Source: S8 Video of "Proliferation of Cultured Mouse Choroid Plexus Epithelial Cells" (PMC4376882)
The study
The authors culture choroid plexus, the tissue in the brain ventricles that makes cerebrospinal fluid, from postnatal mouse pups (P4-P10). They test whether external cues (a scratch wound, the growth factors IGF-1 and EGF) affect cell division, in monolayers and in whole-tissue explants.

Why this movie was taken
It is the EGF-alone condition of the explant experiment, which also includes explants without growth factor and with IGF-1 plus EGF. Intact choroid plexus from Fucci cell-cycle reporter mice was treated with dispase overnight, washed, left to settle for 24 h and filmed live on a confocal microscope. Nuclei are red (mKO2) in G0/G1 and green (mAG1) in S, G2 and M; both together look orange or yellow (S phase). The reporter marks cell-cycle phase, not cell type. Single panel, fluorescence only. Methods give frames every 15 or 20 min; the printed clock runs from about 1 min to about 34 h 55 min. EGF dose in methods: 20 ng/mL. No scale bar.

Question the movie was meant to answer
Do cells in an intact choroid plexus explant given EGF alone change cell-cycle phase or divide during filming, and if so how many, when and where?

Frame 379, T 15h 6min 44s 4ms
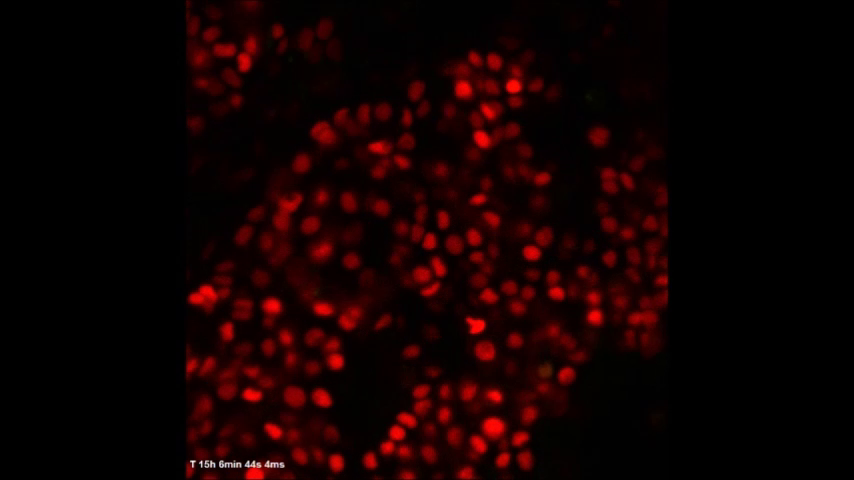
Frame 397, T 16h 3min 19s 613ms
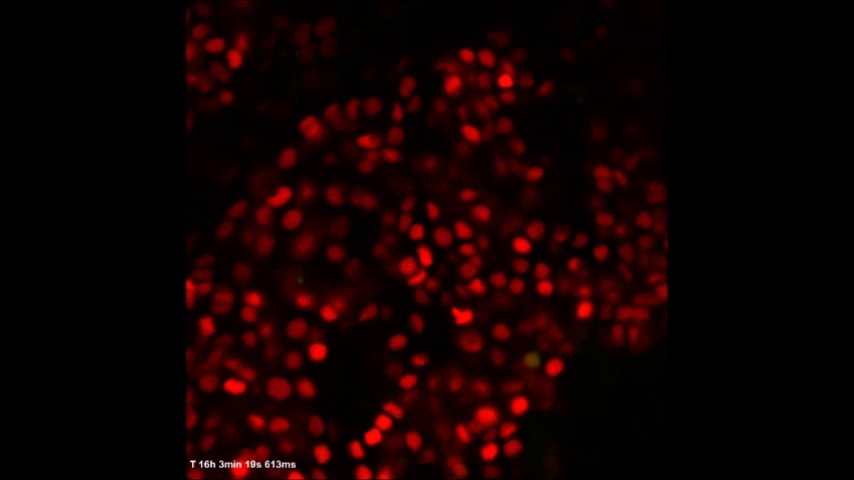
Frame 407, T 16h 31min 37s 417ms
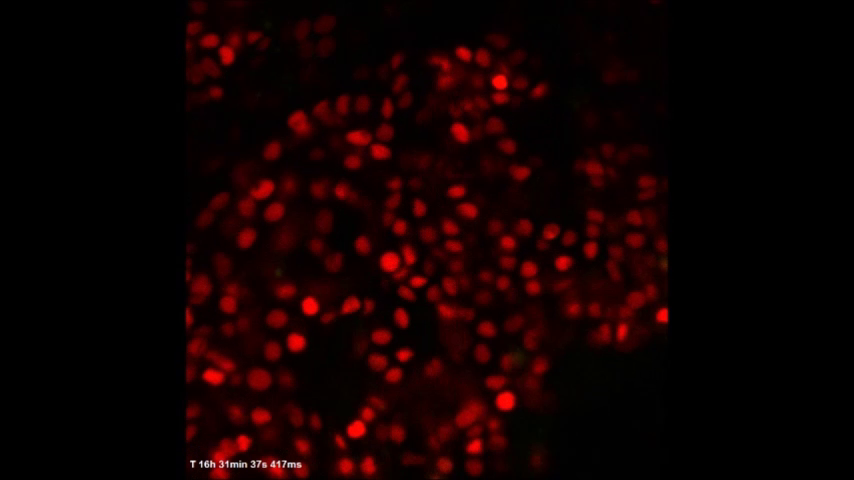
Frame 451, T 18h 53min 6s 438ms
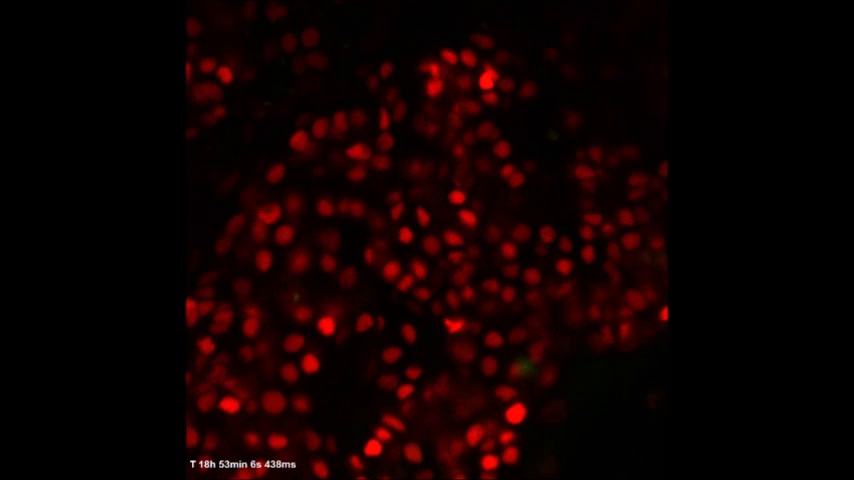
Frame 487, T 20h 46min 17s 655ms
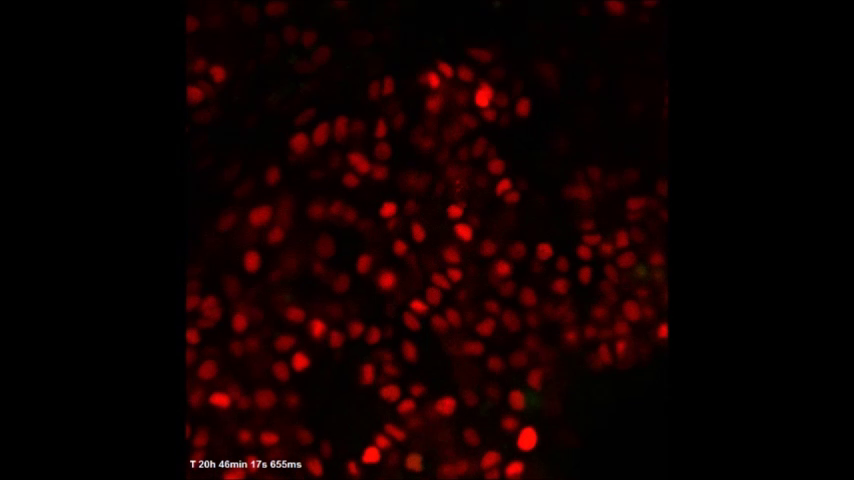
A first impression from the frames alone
A cell gains strong nuclear mAG1, then holds it faintly through its cell body and a tapered process for hours and fades without daughters. Seen: the nucleus is mixed from about 14 h, fades and returns, and becomes a compact bright mAG1 body at about 23-24 h while keeping mKO2. From about 24 h to 27.4 h fainter mAG1 fills a cell body and a process pointing to the margin, a nuclear core remains for much of this time, and the signal is nearly gone by 27.8 h. Known: geminin-based mAG1 is normally nuclear in interphase, spreads after nuclear envelope breakdown and is destroyed at mitotic exit, and a normal mitosis takes well under three hours. Inference: this is not a standard division. Options are nuclear envelope rupture in a cell squeezed at the margin, mitotic arrest or slippage to a tetraploid cell, slow death, or a process-bearing stromal cell or macrophage in which excess probe spills into the cytoplasm. The summary notes similar cells in the IGF-1 plus EGF film, so this could be a repeatable fate of cells that leave G1 in explants. If so, mAG1 counts would overstate productive cycling.

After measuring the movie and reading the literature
Division reporter seen outside nucleus for hours
Three cells in two choroid plexus explants show a normally nuclear cell-cycle reporter in the cell body and a process for hours without a visible division; the cell-wide signal is real, but how much of its change is focus, what causes it and what cells these are remain untested.

What cannot be tested comes first: with one plane and no DNA, lamin or lineage marker, the cause of the signal, the identity of the cells and their final fate stay open.

The observation concerns one cell in the EGF-only explant. It is real. A red nucleus gains green from about 14 h, is saturated near 23-24.5 h, and a green cell body with a directed tail is visible until about 27.4 h. The tail is clearly one-sided, 31/27/21/17 against 15/8/4/2 grey levels at frame 577. At matched brightness the other scorable green nucleus has much less surround: 0.08 against 0.24 at frame 583 and 0.06 against 0.16 at 597. That is 1 of 2 cells.

The sequence needs correction. Tail signal is already measurable at 22.6-23 h, before the peak. The rise and fall are probably partly focus, since neighbours change sharpness and the green/red ratio holds at 1.8-2.0. But the sharpness correlation is weak (p=0.10) and bleed-through could fix that ratio. The last loss begins at a focus change, and the cell is then lost.

The IGF-1 plus EGF film repeats it in 2 of 4 scorable late green cells. While nuclear red was stable, the cytoplasm/nucleus ratio rose from 0.08 to 0.21 in one cell over about 11 h and from 0.10 to 0.17 in the other. Later values of 0.55-0.65 look stronger but are unsafe, because nuclear red falls too and the nuclei may leave the plane. Total green falls in one cell, so transfer out of the nucleus is not shown. The film without growth factor had no green cells to test. The one monolayer mitosis examined was different: an abrupt spread in a rounded cell, over in about an hour.

I favour a cytoplasmic pool of reporter in interphase, process-bearing cells, with focus changes on top (about 60%), over mitosis, slippage, envelope rupture, death or blur alone. Nuclear rupture and mitotic slippage, suggested by the first reader, have no positive evidence here but are not excluded.

The paper summarises EGF alone as little to no proliferation. Fig 5D displays both S6 cells unmarked. The Fucci5 paper already implies weaker nuclear labelling by this generation of probe, and exit from S/G2 without division is known in cell lines. What remains is a description of three cells, and a caution that a green nucleus shows cycle entry, not a completed division.

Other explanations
Focus or blur as the main cause of the changes: about 13%. For: red at the S6 nuclei falls with green late; S8 focus jumps. Against: directed tails; cytoplasm rises while red is stable in both S6 cells.
Acute nuclear-envelope rupture: about 8%. For: margin position, notched nuclei in S6. Against: no sudden jump with recovery is seen; 28-min sampling could miss a brief one.
Ordinary mitosis with daughters out of plane: about 7%. For: mAG1 spreads and is lost. Against: process kept, no rounding, nuclear core visible for hours; the one S5 mitosis took about 1 h.
Prolonged mitosis or slippage: about 5%. Against: no rounding, interphase-like nuclear core.
Slow death: about 5%. For: S8 signal fades. Against: no fragmentation seen by eye; last frames not excluded.
Autofluorescence: about 2%. Against: gradual gain of green in a red nucleus.
Cell type (stromal, macrophage or spread epithelial) is a separate, undecided question. Exit from G2 without division would fit the fading and is untested.

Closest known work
Nearest opened: PMC10958192, the Fucci5 paper, says its probes give "more reliable nuclear labeling" than mAG/mKO2 and shows hGem(1/110) carrying an NLS. Same: implies imperfect nuclear labelling by this probe generation. Differs: no gradual cytoplasmic spread in the passages read.
PMC10338338 (opened): up to 15% of post-restriction-point cells leave the cycle with 4N DNA and APC/C back on, without mitosis. Same: post-G1 cell failing to divide. Differs: cell lines, DNA measured, no relocation in the passages read.
PMC7812317 (abstract only): cyclin A2 becomes nuclear plus cytoplasmic at S/G2; different protein.
PMC13661264 (abstract only): nucleo-cytoplasmic leakage without envelope rupture in zebrafish neural crest; different system.
PMC4926759 (passages only): Fucci astrocytes under arsenite mostly die after S entry; no cytoplasmic mAG1 passage found.
PMC4376882: source paper.
Left as new: only the description of 3 choroid plexus explant cells with cytoplasmic mAG1 for hours.

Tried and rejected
Sharpness correlation: weak, not used as proof of focus. Green/red ratio as a focus control: weakened by bleed-through. Surround/core ratio in dim or edge nuclei: unreliable. S6 late ratios of 0.55-0.65: not relied on. Tracking before 377 and after about 649 failed. S2 tracking before frame 681 was on another nucleus. The Fig 5 dividing cell crop was too small to score. S3 not measured. Six searches found no report of cytoplasmic mAG1 in Fucci explants; a limited search. First draft's claims of a monotonic S6 rise and nucleus-to-cytoplasm transfer were withdrawn on rechecking a check.

